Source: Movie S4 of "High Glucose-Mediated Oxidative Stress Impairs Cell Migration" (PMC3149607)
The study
The authors culture several cell types in low glucose (5 mM D-glucose), high glucose (25 mM D-glucose) or an osmotic control medium (25 mM L-glucose), and measure migration, protrusions, substrate adhesions, cell shape, Rho GTPase activity and reactive oxygen species.

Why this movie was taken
It is the high-glucose member of a pair, with Movie S3 as the low-glucose control. CHO.K1 cells were kept in the medium for 2 days, transfected with GFP-paxillin, and filmed 24 h later on glass coated with fibronectin (2 µg/ml). GFP-paxillin (shown in grey) marks cell-substrate adhesions. Imaging is TIRF, which lights up only a thin layer next to the glass. Single panel; the printed clock runs from 0 to 1179 s, 195 frames, about 6 s apart (calculated from the clock). No scale bar is visible in the frames supplied. The authors counted an increase in an adhesion's size and fluorescence intensity as signs of maturation.

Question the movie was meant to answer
How do the paxillin-labelled adhesions behave over about 20 min in cells cultured in high glucose?

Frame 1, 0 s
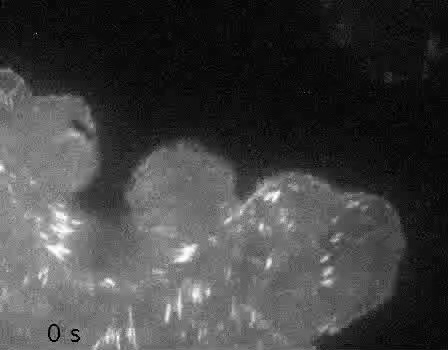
A CHO.K1 cell, or possibly a few abutting ones, grips fibronectin through integrins, whose cytoplasmic tails gather paxillin, a scaffold that links adhesion to actin and to Rac and Rho signalling. In migrating cells generally, Rac-driven actin polymerization pushes a thin lamellipodium forward and small nascent adhesions form beneath it. Some disassemble within a minute or so, while others elongate and recruit more paxillin as actomyosin pulls on them. The movie asks how that balance of assembly, maturation and turnover, and the stability of the protrusions it supports, looks after days in high glucose.

At the start, the cell has several broad, rounded lobes close to the glass, filled with diffuse GFP-paxillin that is probably mostly the cytosolic pool. The middle lobe has almost no distinct adhesions; bright clusters sit at its base instead. The lobe farthest toward the cell-free side has a row of discrete adhesions set well behind its smooth margin, whereas its neighbour carries some close to the edge. Elongated, streak-like adhesions deeper in the cell body suggest maturation under tension. The adhesion-poor lobes could be freshly extended or poorly anchored; one frame cannot show which, or whether any edge is advancing.

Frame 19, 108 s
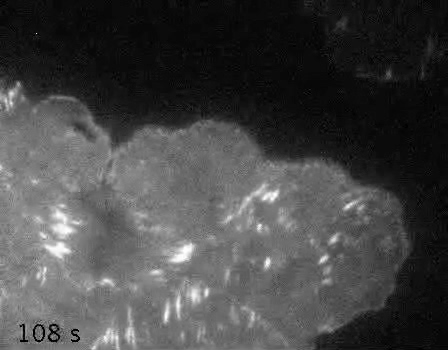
The middle lobe is a growing protrusion, which settles the earlier question about whether it was advancing. It spreads forward and to both sides, its front slowing on one half after about 30 s and on the other after about a minute, then divides into two scallops and meets its neighbour by about 90 s. Actin polymerization, probably Rac-driven, would explain this broad spreading. Hardly any distinct paxillin adhesions form beneath the new membrane, so assembly either lags behind the edge or yields adhesions too small or brief to resolve. The bright clusters at the lobe's base hardly move, consistent with older adhesions holding the rear while the front extends.

Along the seam with the lobe toward the cell-free side, separate paxillin spots become a more continuous streak, perhaps following an actin bundle at the former edge. In the outermost lobe, the rearmost adhesions in the row fade while one nearer the front elongates, so turnover and maturation coexist. At the opposite end, a small lobe pulls back as bright streaks appear, suggesting contraction on strengthening adhesions.

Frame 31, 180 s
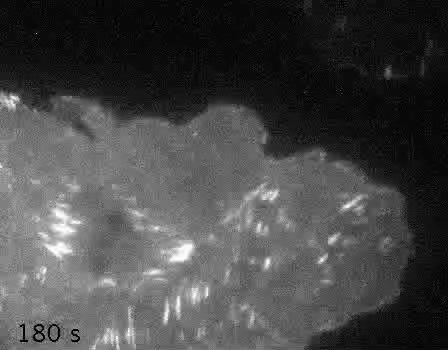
The middle lobe keeps protruding, but unevenly. The scallop beside the opposite-end lobe advances until about 130 s, then nearly stalls, while the other advances mainly from about 130 to 170 s. Locally regulated actin polymerization, perhaps patchy Rac activity, could produce this. The cleft with the opposite-end lobe fills in and the seam disappears by about 144 s, leaving continuous paxillin signal, which favours two lobes of one cell, though closely overlapping cells are not excluded.

Paxillin recruitment lags well behind most of this front. The exception is one small spot that appears just behind the cleft between the scallops at about 126 s and then stays fixed, as a nascent adhesion held on fibronectin would. At the lobe's base, fine streaks brighten and sharpen beside the steady bright cluster, suggesting maturation under actomyosin pull. In the outermost lobe, the streak nearest the front also enlarges and brightens while the membrane ahead of it advances at about a third to half of the middle lobe's fastest pace and the outer side barely moves, so adhesion growth here does not require rapid edge advance.

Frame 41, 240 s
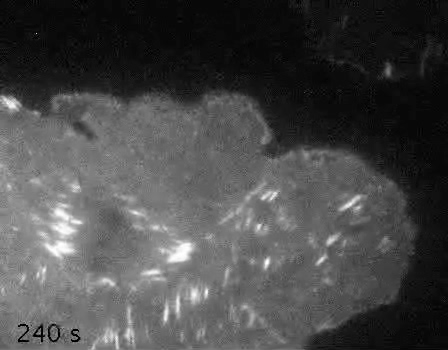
The middle protrusion is becoming a broader, more even front. The scallop that had nearly stalled advances again and covers the most ground this minute, while its neighbour moves forward steadily at about half that pace. The cleft between them becomes shallow by 240 s. The restart suggests that actin-driven protrusion is switched on locally and intermittently, probably through shifting Rac activity.

Paxillin now faintly speckles parts of the leading rim, consistent with nascent adhesions, though membrane ruffles could look similar. The spot near the cleft stays in place while the edge moves away ahead of it, then is dim by 240 s without having clearly enlarged. It was probably a small adhesion that lasted about two minutes and turned over instead of maturing.

Older adhesions at the lobe's base and the large streak in the outermost lobe largely persist. Along the seam, paxillin forms a thinner, more continuous line as some spots behind it dim, strengthening the idea of recruitment along an actin bundle. The outermost lobe smooths its front and also advances, by about half as much as the fastest part of the middle lobe.

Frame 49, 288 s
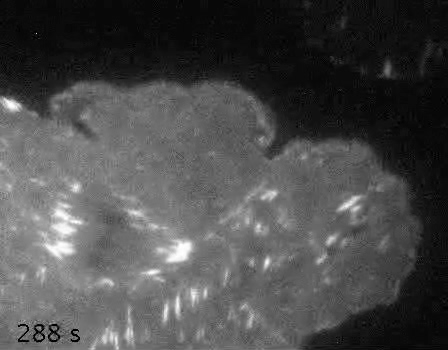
The middle protrusion evens out its front as the two remaining notches between its scallops catch up with the crests. The membrane in the notches moves faster than the already advanced parts, leaving only shallow dips by 282–288 s. Actin polymerization has probably spread along the whole edge, with membrane tension perhaps helping to straighten it. The outermost lobe's front now advances about as fast as the middle lobe's, but its side lags, and the two bulge separately and leave a new indentation between them, so local, patchy protrusion appears here too.

Paxillin still forms no strong adhesions under the new membrane. One or two faint specks well behind the front stay in place from about 270–282 s onward, possibly nascent adhesions, though they are near the noise limit. The adhesions at the lobe's base persist without clear growth, as does the large streak in the outermost lobe, while some smaller adhesions behind that streak dim, suggesting partial paxillin loss. Protrusion therefore continues without visible maturation near the front.

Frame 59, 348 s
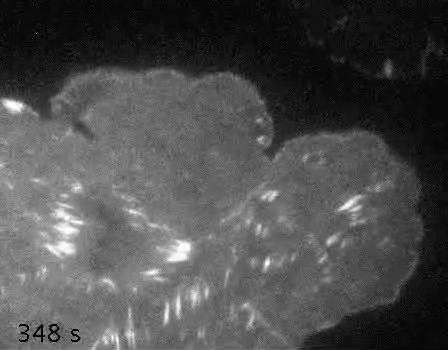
The middle lobe keeps protruding, again in turns: its central scallop pushes ahead until about 318 s, then the scallop nearest the opposite-end lobe catches up and the notch between them nearly disappears by 348 s. The notch on the other side remains. Actin assembly, probably under shifting Rac activity, therefore still seems to be controlled locally. The outermost lobe advances as fast as much of the middle front and fills its recent indentation, giving a smoother, rounder front.

The faint specks well behind the middle lobe's front stay in place through the interval, although they come close to the noise near 348 s. If they are nascent adhesions, they have held for more than a minute without maturing. Along the lobe's flank facing the outermost lobe, where the edge has almost stopped, two paxillin spots become more distinct and persist, perhaps because a stalled edge gives small adhesions time to gather paxillin.

The outermost lobe's large streak persists, with fainter paxillin ahead of it toward the filled indentation. The base adhesions hold without clear growth.

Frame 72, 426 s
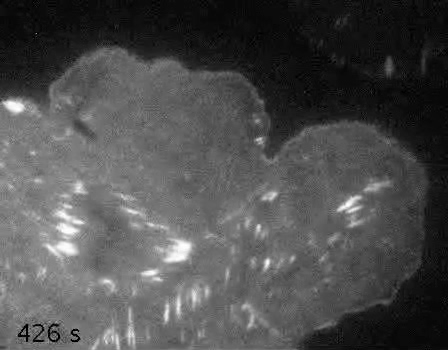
The middle lobe now concentrates its protrusion in the scallop nearest the opposite-end lobe. That front gains ground mostly between about 384 and 414 s and rises into a rounded peak, while the central scallop creeps forward and the third barely moves. This again fits local bursts of actin assembly, probably with shifting Rac activity, and the front loses its earlier evenness. The advancing scallop gathers no distinct, persistent adhesions at its tip, so protrusion still outpaces visible paxillin recruitment.

In the outermost lobe, the faint paxillin ahead of the large streak grows into a brighter, elongated adhesion, meeting the authors' criteria for maturation. It strengthens well behind an edge that advances modestly, perhaps under actomyosin pull, so adhesions can mature while their lobe protrudes. Farther back, a smaller adhesion fades, suggesting turnover.

The two spots on the middle lobe's stalled flank persist without clear enlargement, and the base adhesions largely hold.

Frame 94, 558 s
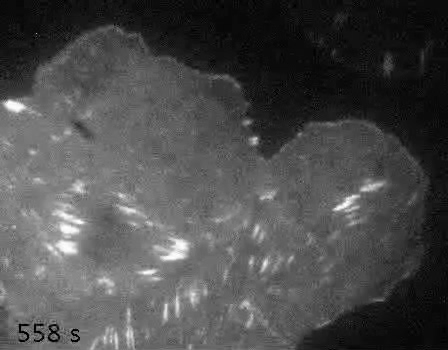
The middle lobe now pushes forward on one side and withdraws on the other. The scallop nearest the opposite-end lobe advances most by 492 s, then widens toward that lobe as its side catches up by 558 s. The flank facing the outermost lobe, stalled earlier, draws back gradually. Actin assembly has probably concentrated in the first scallop while contraction or weak anchorage lets the flank retreat.

The two paxillin spots on that flank end up at the membrane, which bows inward around them. They probably anchor it locally, but both also slide inward a little, the farther-forward one more, so their grip is incomplete. Behind the advancing scallop, a short paxillin streak brightens and sharpens to a peak near 474 s, then loses about half its contrast by 558 s but remains in place, a brief strengthening followed by partial paxillin loss.

The outermost lobe's front stops advancing. Its recently matured adhesion persists as a compact streak while smaller ones behind it fade. In the lobe between it and the middle lobe, the large adhesion that lay just behind the edge at the start keeps losing paxillin now that the front has moved far ahead. The base adhesions hold, with one cluster looking more divided, possibly from partial paxillin loss.

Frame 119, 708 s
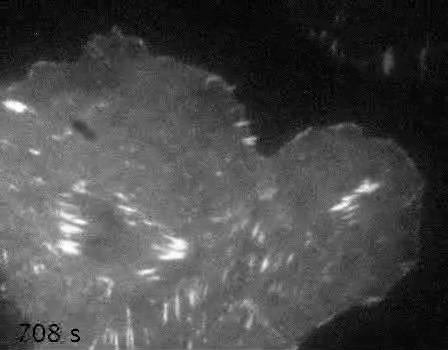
The middle lobe's leading scallop has lost its stable front, while protrusion shifts sideways toward the opposite-end lobe. New membrane spreads there from about 636 s, beyond the large, steady adhesion that had marked the border. Between 660 and 708 s, part of the scallop's side withdraws, leaving a notch beside a ragged, dim crest. With at most faint paxillin patches beneath it, this membrane was probably poorly anchored. In TIRF, the dimness could mean that it is thinning or lifting from the glass.

The flank facing the outermost lobe keeps retreating. Its two paxillin spots become short streaks pointing inward, and similar small streaks appear farther forward along the edge, suggesting adhesion growth under actomyosin pull as the edge withdraws. Well behind this flank, a small adhesion brightens distinctly from about 680 s, so new paxillin recruitment begins where protrusion has stopped.

In the outermost lobe, the two main streaks join into a nearly continuous adhesion that shifts slightly inward as the front starts to pull back. The once-large adhesion behind the cleft is now only a diffuse patch, so not every big adhesion is a lasting anchor. The base adhesions largely hold.

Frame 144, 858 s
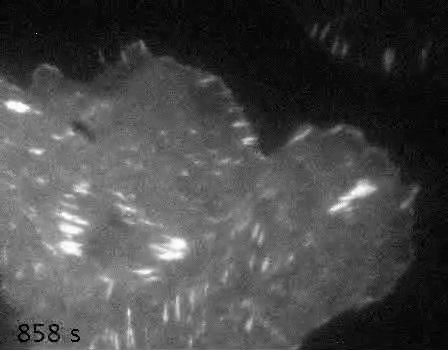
The small retreat already begun in the outermost lobe gathers pace, and adhesions strengthen at its edge as the membrane withdraws around them. On the outer side, a paxillin streak is faint by about 756 s, then brightens and elongates without moving, until it sits on a small projecting point by 858 s. A second streak strengthens near the cleft. Both meet the authors' criteria for maturation, probably because actomyosin pulls against a held edge. The lobe's main adhesion thickens and fuses further as the fine streaks beside it fade.

The middle lobe's ragged crest largely collapses, leaving small paxillin-containing points, possibly retraction fibres or small adhesions. This supports poor anchorage there. Its retreating flank slows, and the streaks along it persist. Well behind the flank, a group of about ten small, fixed adhesions becomes distinct, mostly from about 770 s, in an area that had held only a few while the front was advancing. Nascent adhesions elsewhere form within the moving lamellipodium (PMC2535565), so this recruitment so far behind a stopped edge probably reflects new attachment or faint earlier contacts gathering paxillin.

A neighbouring cell, visible mainly by its adhesions, also forms more distinct elongated streaks. The base adhesions hold.

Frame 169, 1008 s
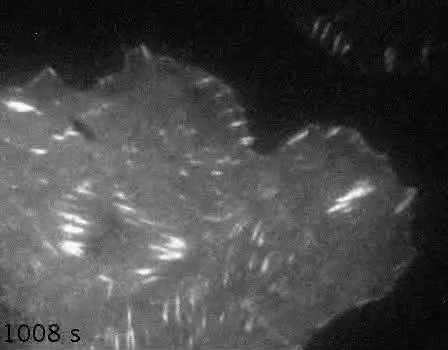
The cell is now mostly in slow, restrained retreat. Edge adhesions hold parts of the boundary while unanchored membrane draws back between them. In the outermost lobe, the streak near the cleft sharpens, and the paxillin farther along the front condenses into a distinct short streak. The streak on the outer point broadens but shifts slightly inward with the edge, so its grip is incomplete. Actomyosin pull probably drives both the strengthening and the sliding.

The lobe's main adhesion reverses its earlier thickening: its outer end narrows and it separates into parallel streaks, suggesting partial paxillin loss rather than wholesale disassembly. The middle base cluster also looks more divided.

The rounded bulge on the opposite-end side collapses to a paxillin-tipped point, mostly by about 906 s, and the middle lobe's crest is reduced to another. Well behind the retreating flank, the group of small adhesions persists and grows to about a dozen. One of them nearly doubles in contrast, while the one nearest the flank peaks at about 930 s and then weakens, so maturation and turnover occur side by side. The flank's own streaks remain, moving inward only slightly.

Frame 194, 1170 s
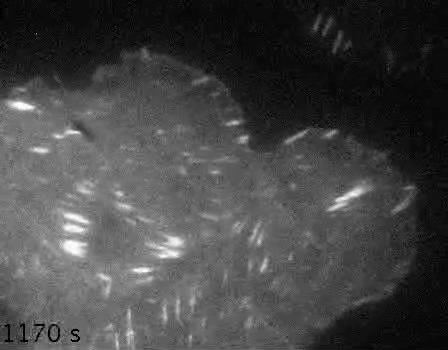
The outermost lobe stops its net retreat and makes a small recovery. Membrane gradually fills the hollows on both sides of the adhesion-tipped outer point, so by 1170 s the point barely projects. Actin assembly has probably resumed between the anchors. The streak at the point keeps its total paxillin but spreads into a broader, curved band that slides inward, suggesting remodelling more than further maturation or loss. The lobe's main adhesion persists but keeps thinning at its outer end into parallel streaks.

Along the middle lobe's flank, several small streaks fade while the two nearest the cleft remain, moved slightly inward. Behind the flank, most of the small adhesions persist, but the one nearest the flank disappears by about 1070–1090 s, so only some of these adhesions become durable. The opposite-end point mostly collapses, leaving a thin fibre, although a little membrane spreads beside the middle crest.

The base cluster nearest the opposite end resolves into three strong streaks, the uppermost thicker than before. In the neighbouring cell, two outlying adhesions fade while others persist. Long-lived anchors and selective turnover thus coexist to nearly the end, with little net edge movement.

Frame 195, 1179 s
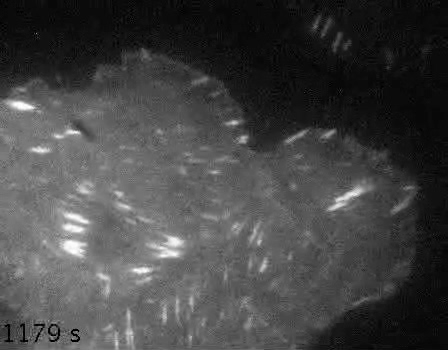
The adhesions and cell edge show no clear change over these last 9 s, which is short compared with the minutes over which adhesions here have strengthened or faded. The outermost lobe keeps its main adhesion as parallel streaks, along with the streaks near the cleft and at the outer point, and the base clusters hold their places. The thin fibre beside the middle lobe is harder to see, but a difference this small could be noise.

Across the 20 min, this cell combines long-lived, paxillin-rich anchors with smaller adhesions of mixed fate, and at least one large adhesion was lost. The middle lobe protruded fastest with few visible adhesions and then partly collapsed. Small adhesions became common beneath it only after its front had stopped, and edge streaks strengthened while edges stalled or retreated; the outermost lobe's main streak is an exception, growing well behind an advancing edge. Actomyosin pull on held integrins probably contributes, although neither force nor Rac activity was imaged here. Whether high glucose alters this balance requires comparison with the low-glucose control and more cells.

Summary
This CHO.K1 cell protrudes, probably by Rac-driven actin assembly, and holds fibronectin through paxillin-containing integrin adhesions that strengthen or disassemble. From 0 to 240 s, the middle lobe spread quickly and merged with its neighbours, with few distinct adhesions beneath its new membrane. Its scallops then advanced in turns until about 560 s. The outermost lobe's front also advanced, nearly as fast as the middle lobe's after about 240 s, and stopped by about 480 s. By 426 s an adhesion ahead of its main streak had enlarged and brightened; the two later merged. From about 640 s, the middle lobe's poorly anchored crest became ragged and largely collapsed. Well behind its stopped flank, about ten small adhesions became distinct, mostly between 700 and 860 s. By 858 s, streaks had also strengthened along that flank and around the retreating outermost lobe. Retreat slowed by about 1008 s, and a small recovery filled hollows beside the outer point by 1170 s. Large adhesions at the middle lobe's base remained in place throughout, but a large one in the lobe between the middle and outermost lobes gradually vanished. Actomyosin pull probably links these events, but it was not imaged.

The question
The movie answers this partly. Adhesions follow three courses. Most large anchors last the full 20 min (0 to 1179 s), though one present at the start fades to almost nothing. Few small adhesions form near the fast front, and those lasted from about two minutes (126–250 s) to many minutes without clear maturation; one streak behind it brightened to 474 s, then dimmed over about four minutes. A minority mature by the authors' criteria: in the advancing outermost lobe (0–426 s), at retreating edges (about 600–1008 s) and among the small adhesions behind the stopped flank (about 680–1008 s). Maturation is therefore sparse beneath the fast protrusion, but not abolished. TIRF background and compression may hide small nascent adhesions, so turnover rates are uncertain. The control cell in Movie S3 looks different: bright paxillin covers roughly 4–18% of its edge zone, against about 1% or less along the middle lobe's edge here. Magnification and brightness may differ, and one cell each cannot show that high glucose is the cause; that requires measured lifetimes in many cells.

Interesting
1. Small adhesions became common in the middle lobe only after its front stopped, and edge streaks strengthened where the edge stalled or retreated. The outermost lobe's main streak is an exception, growing well behind an advancing edge. Edge slowing may allow maturation, or adhesions may slow the actin behind the edge, as nascent ones do to actin flow in other spreading cells (PMC2535565). Tension need not set the growth rate: in U2OS cells it stayed constant when tension fell by 75% (PMC3726642). The association is fairly clear, its direction uncertain. Test with kymographs of edge speed and paxillin intensity, actin-flow and traction-force imaging, and graded myosin inhibition.

2. The middle lobe spread far with few visible adhesions, then its crest collapsed. Weak anchorage could make protrusions short-lived; in other cells, knocking down Nudel left protrusions poorly attached and shrank the cell edge (PMC2684528). Local loss of Rac activity could also explain it. Moderately sure. Test by imaging actin, paxillin and a Rac biosensor together, and by varying the fibronectin dose.

3. Large adhesions separated into parallel streaks: the outermost lobe's main one between 858 and 1179 s, and the middle base cluster gradually after 426 s. They may be remodelling along separate actin bundles. Bleaching could expose existing gaps, but the cell body dimmed only about 7% while the main adhesion's bright area shrank by over a third. Low to moderate confidence. Test with actin co-labelling, higher-resolution imaging, FRAP and lower illumination.

